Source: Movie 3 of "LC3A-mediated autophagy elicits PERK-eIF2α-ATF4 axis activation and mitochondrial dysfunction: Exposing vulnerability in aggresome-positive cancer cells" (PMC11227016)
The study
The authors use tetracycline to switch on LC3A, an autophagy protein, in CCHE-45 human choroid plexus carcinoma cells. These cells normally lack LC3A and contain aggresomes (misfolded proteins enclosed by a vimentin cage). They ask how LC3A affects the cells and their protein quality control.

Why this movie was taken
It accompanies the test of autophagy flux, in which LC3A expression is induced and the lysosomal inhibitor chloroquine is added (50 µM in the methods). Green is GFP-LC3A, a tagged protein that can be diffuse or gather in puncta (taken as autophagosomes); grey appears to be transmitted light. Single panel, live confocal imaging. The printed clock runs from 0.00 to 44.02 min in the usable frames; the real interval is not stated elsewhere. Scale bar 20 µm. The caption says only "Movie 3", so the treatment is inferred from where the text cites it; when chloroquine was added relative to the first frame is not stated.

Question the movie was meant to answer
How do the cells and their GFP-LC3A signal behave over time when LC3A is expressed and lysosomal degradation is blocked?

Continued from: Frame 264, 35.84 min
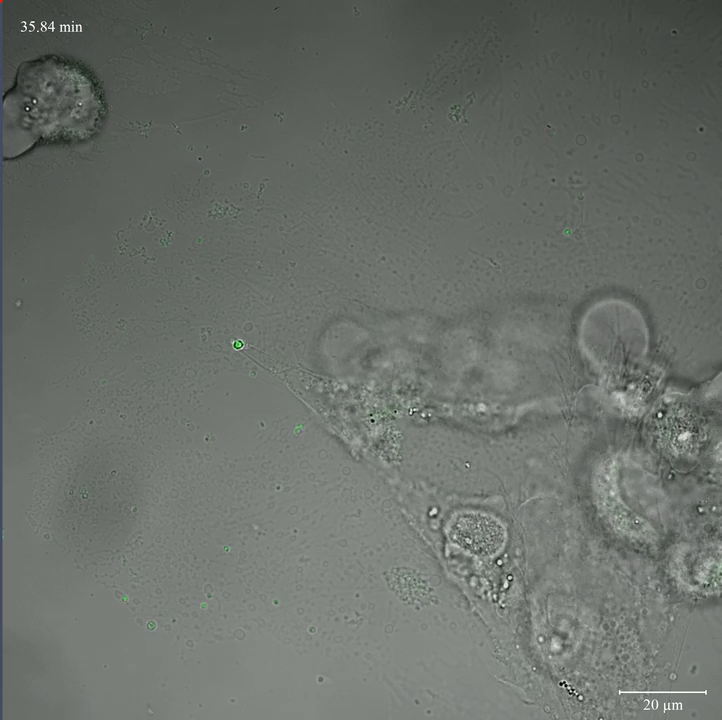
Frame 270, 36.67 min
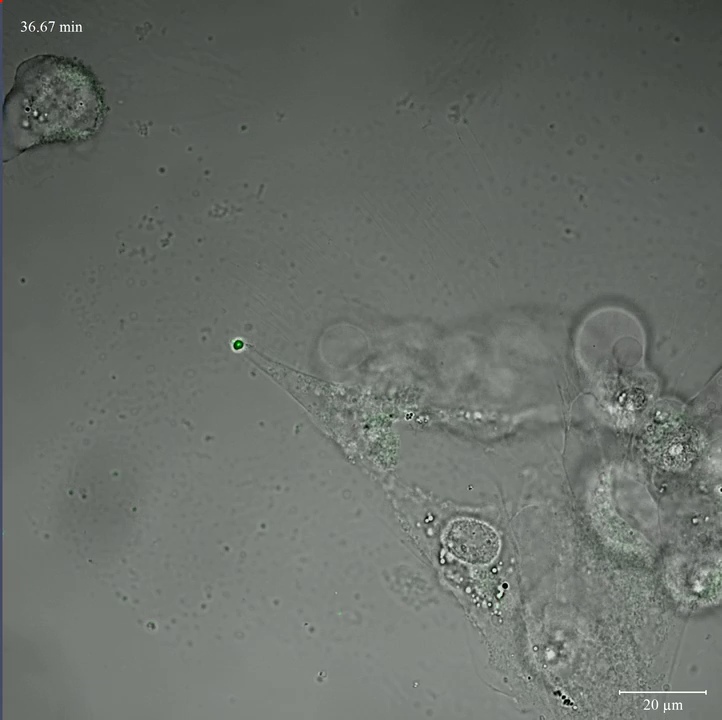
The connected cells keep compacting and swinging around their anchor. The crescent-shaped cell and its rounded neighbour shift about 3.5 µm, and the oval nucleus and upper dome about 2 µm, while the LC3A-bearing remnant stays fixed. With focus now above the substrate, granular cytoplasm is seen tapering to that remnant. It therefore probably still marks an adhesion site at the end of a retracting tail, where contractile tension is resisted.

The corner cell's clear lobe becomes a narrower, granular margin. Cytoplasm has probably refilled a shrinking bleb, which suggests its cortex still works. The upper dome persists at a similar size; a circle about 7 µm wide inside its outline could be a vacuole or an overlapping bleb.

Fine LC3A reappears beside the tail and among the granules next to the intact-looking nucleus, just as the substrate specks fade. This opposite change is focal, so it shows neither new autophagosomes nor clearance, and the cellular LC3A pool persists.

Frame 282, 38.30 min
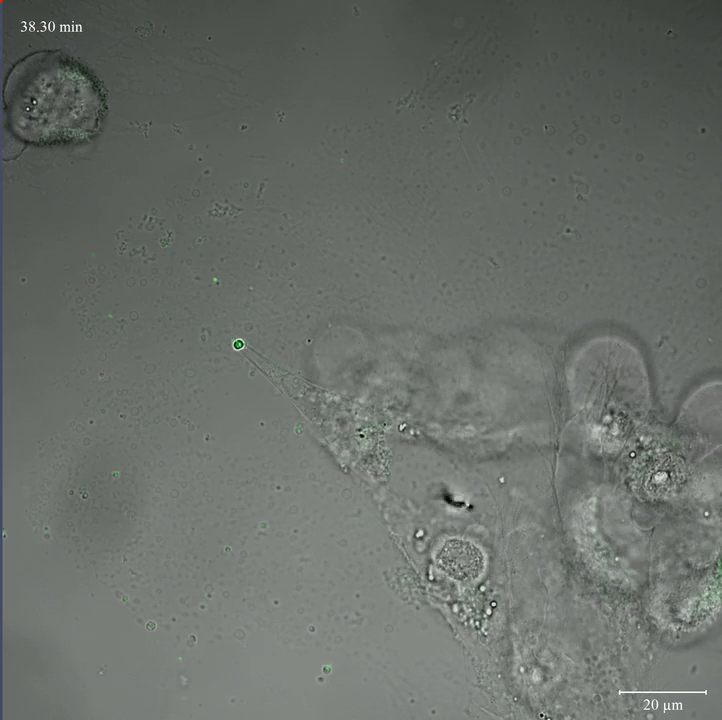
The connected cells keep swinging around the fixed LC3A-bearing remnant, at a slightly quickening pace. The upper cells shift about 7.5 µm, the oval nucleus 5 µm and granules near the tail about 3 µm, a gradient expected if contractile tension acts on a group still held at the tail tip. Focus has dropped to the substrate, revealing retraction fibres crossing beneath the upper dome. The dome therefore probably overhangs the substrate unattached, as expected of a bleb. Its slightly wider outline may be defocus, so growth is unproven.

The corner cell develops a clear rim outside its granular cytoplasm, mostly after 37.50 min. Its membrane has probably lifted from the cortex again, so blebbing continues there.

LC3A specks reappear on the substrate as signal beside the tail fades, again a focal exchange. LC3A looks stronger in the cell at the field edge, but that cell is being pulled into view, so this is not evidence of accumulation.

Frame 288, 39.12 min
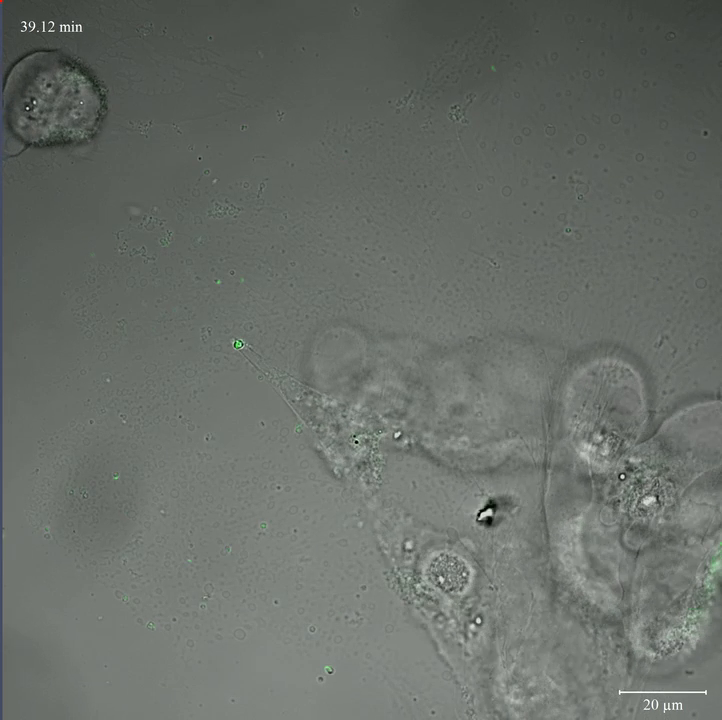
The connected cells keep swinging around the fixed LC3A-bearing remnant. The granular upper cell shifts about 6 µm and its dome about 5 µm, the oval nucleus moves 4 µm, and granules near the tail move only about 2 µm. The anchored tip therefore still resists tension that is probably actomyosin-driven and passed through cell contacts.

The second dome, beside the upper dome, extends several micrometres farther toward it than this shared movement explains. Pressure-driven bleb expansion would fit, but so would rotation of a cell only partly in view. A clear circle about 4 µm wide becomes distinct beside an existing bulge below the granular cell; it could be a new small bleb or a vacuole coming into focus. The corner cell keeps its clear rim, so its membrane has not yet resettled.

LC3A persists at the margin of the cell entering at the field edge, without clear accumulation. The puncta below the oval nucleus fade as its granules blur, so this is not evidence of clearance.

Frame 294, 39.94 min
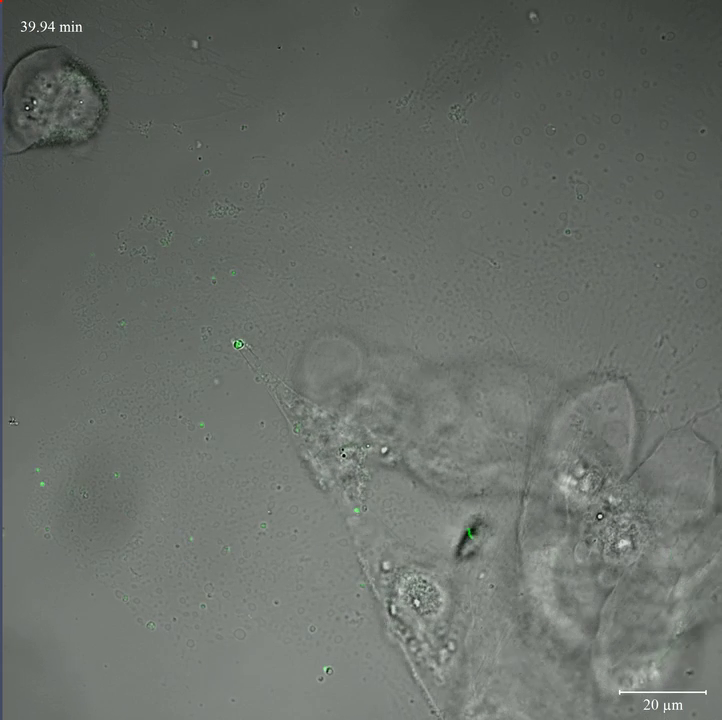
The connected cells swing about twice as fast as before, as if adhesions resisting their actomyosin tension have given way, though no break is visible. The granular upper cell travels about 11 µm, the oval nucleus 8–9 µm and granules near the tail 4–5 µm, while the LC3A-bearing tip stays fixed and still acts as the pivot.

The upper dome changes from round to tapered: its base moves about 10 µm but its far edge only about half that, and this edge now meets fibres on the substrate. The second dome becomes angular, with fibres running from its corners. Tethered membrane is probably being stretched as the cell bodies pull away, so my earlier view that the upper dome overhangs unattached was probably wrong, although lower focus may also reveal its basal outline.

LC3A fades in the cell at the field edge as its granules blur, so this is not evidence of clearance. The fluorescent streak on the tumbling dark particle is probably autofluorescence or reflection.

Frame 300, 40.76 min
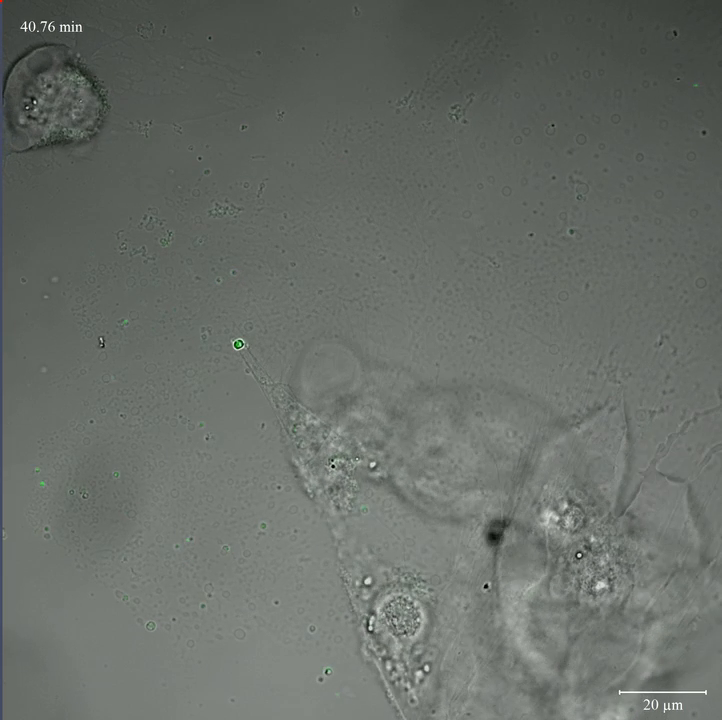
The connected cells keep swinging around the fixed LC3A-bearing tip, nearly as fast as in the previous step: the granular upper cell moves about 10 µm, the oval nucleus 7 µm and granules near the tail 4 µm. The faster swing is therefore sustained, as expected if some adhesions have released while others still hold.

Retraction is now stretching the clear membrane into sheets. The upper dome becomes a pointed, tent-like sheet whose tip shifts only about 3 µm while its base follows the cell. The second dome's angular corner is drawn back about 12 µm, and its beaded thread lengthens. This supports tethered membrane more than focus alone, so these structures no longer behave like pressure-filled blebs.

The oval nucleus shows a continuous rim as it sharpens, and faint LC3A reappears among granules beside it. Signal elsewhere fades with defocus, so neither clearance nor accumulation is shown.

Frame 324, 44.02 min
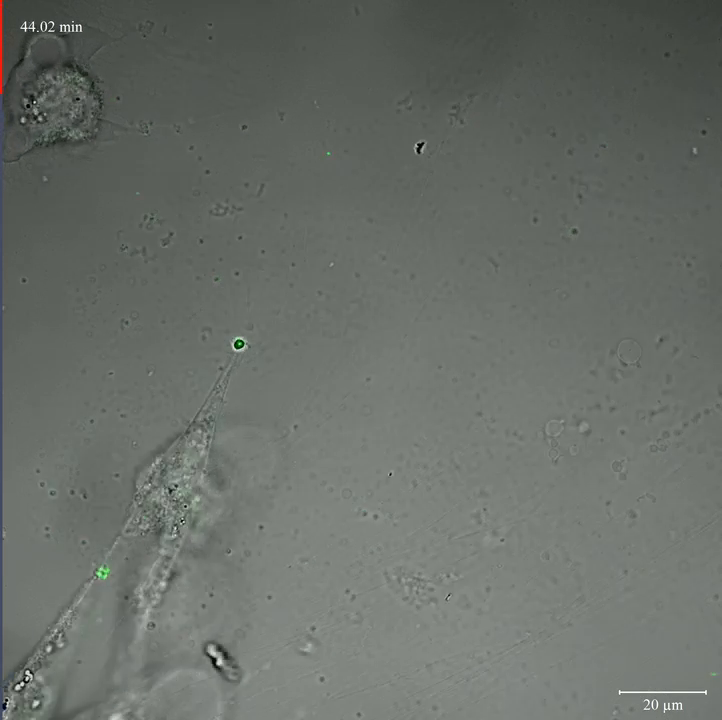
The connected cells break free of their outer membrane tethers and swing about 60° around the fixed LC3A-bearing tip, leaving mostly the tail and its granular cytoplasm in view. The oval nucleus now moves roughly 20 µm or more per 0.8 min, about three times faster than before. By 41.59 min the stretched thread carries a bulb; by 42.41 min the sheets have gone, and rounded membrane bodies lie behind, drifting outward as expected of snapped, recoiling tethers. Granules near the tail stay about 35 µm from the tip, so this is rotation more than shortening. My earlier emphasis on contraction was therefore probably too strong: medium flow could swing the loosened group, though pull from cells out of view also fits.

The corner cell keeps the clear rim it has had since about 38 min, and a clear round compartment within it grows from about 6 to 7 µm. Its membrane is still lifted from the cortex, so blebbing persists there without visible recovery.

The bright GFP cluster touching the strand was already fixed there before the strand arrived, so it is probably settled debris. The faintly fluorescent granular patch is the same fixed substrate patch seen earlier, uncovered again as the cells left. With most cells gone, falling LC3A signal cannot mean clearance, and flux remains unresolved.

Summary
Autophagosomes carry lipid-bound LC3A and normally fuse with lysosomes, where cargo and trapped LC3A are degraded. Blocking that step with chloroquine should make puncta build up if autophagosomes keep forming. Here, spread carcinoma cells begin with mostly diffuse or finely granular GFP-LC3A, juxtanuclear puncta in several cells and, in one cell, a dense juxtanuclear LC3A cluster about 9 µm across (0.00 min). That cluster travels with its cell, becomes narrower as the cell is drawn out, and repeatedly fades and returns with focus, without growth. Earlier work on fixed CCHE-45 cells found LC3A structures surrounding aggresomes (PMC5556083), which it may resemble.

The larger change is loss of adhesion. Margins draw in from about 6.5 min, and most cells are retracting by 17.81 min, leaving fibres and membrane patches, probably because actomyosin tension exceeds adhesion. Blebs appear from about 20 min, and one clear dome persists from 25 to about 40 min. From about 31 min the connected cells begin to swing around a fixed, fluorescent tip, faster after 39 min. By 42.41 min the stretched membrane sheets have gone, and at 44.02 min mainly an anchored tail remains. Death is not demonstrated.

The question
The movie answers it partly. Cell behaviour is clear: cells that are flat at 0.00 min retract (17.81 min), bleb (32.58 min) and largely detach (44.02 min), although the corner cell still forms blebs. The LC3A response is not clear. Existing puncta persist, but no accumulation appears. In the elongated cell, detectable puncta fall over the first five minutes, jump about threefold with the focus shift near 5.7 min, then decline again; later changes coincide with focus, cell thickening or departure from view. Gradual dimming may include bleaching. Flux is therefore neither shown nor excluded, especially as chloroquine blocked autophagosome-lysosome fusion only partly for LC3B in these cells (PMC5556083). Retraction cannot be assigned to LC3A, chloroquine or light damage, because drug timing is unknown and no matched control is shown. A z-stack series comparing cells with and without each treatment would be needed.

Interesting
1. A compact, light-bending body about 2.5 µm wide stays fixed from 0.00 min and becomes the pivot of the detaching group. It could mark a strong adhesion or be a shed remnant or particle caught there. Its signal hardly fades after about 16 min outside brief focus changes, while cellular GFP-LC3A becomes faint, so autofluorescence is a serious alternative. Its fixed position is certain, its identity is not. Imaging paxillin, a membrane marker and untagged control cells would test this.

2. The upper dome lasts about 15 minutes, then stretches into a tethered sheet. Membrane-cortex repair may be impaired there. The corner cell's early blebs reshape or refill within minutes, but its last clear rim also persists, from about 38 min to the end, so repair may be failing there too. I am confident both persist, but less sure that repair fails. Actin and ezrin reporters, a myosin inhibitor and a membrane-integrity dye could test this.

3. Retracting cells leave membrane patches with faint green specks (34.21 min). Detachment may shed LC3A-containing cytoplasm or vesicles, which would lower cellular signal without degradation. Confidence is low, since specks also drift by. Membrane and lysosome markers, GFP-only controls and correlative electron microscopy would help.

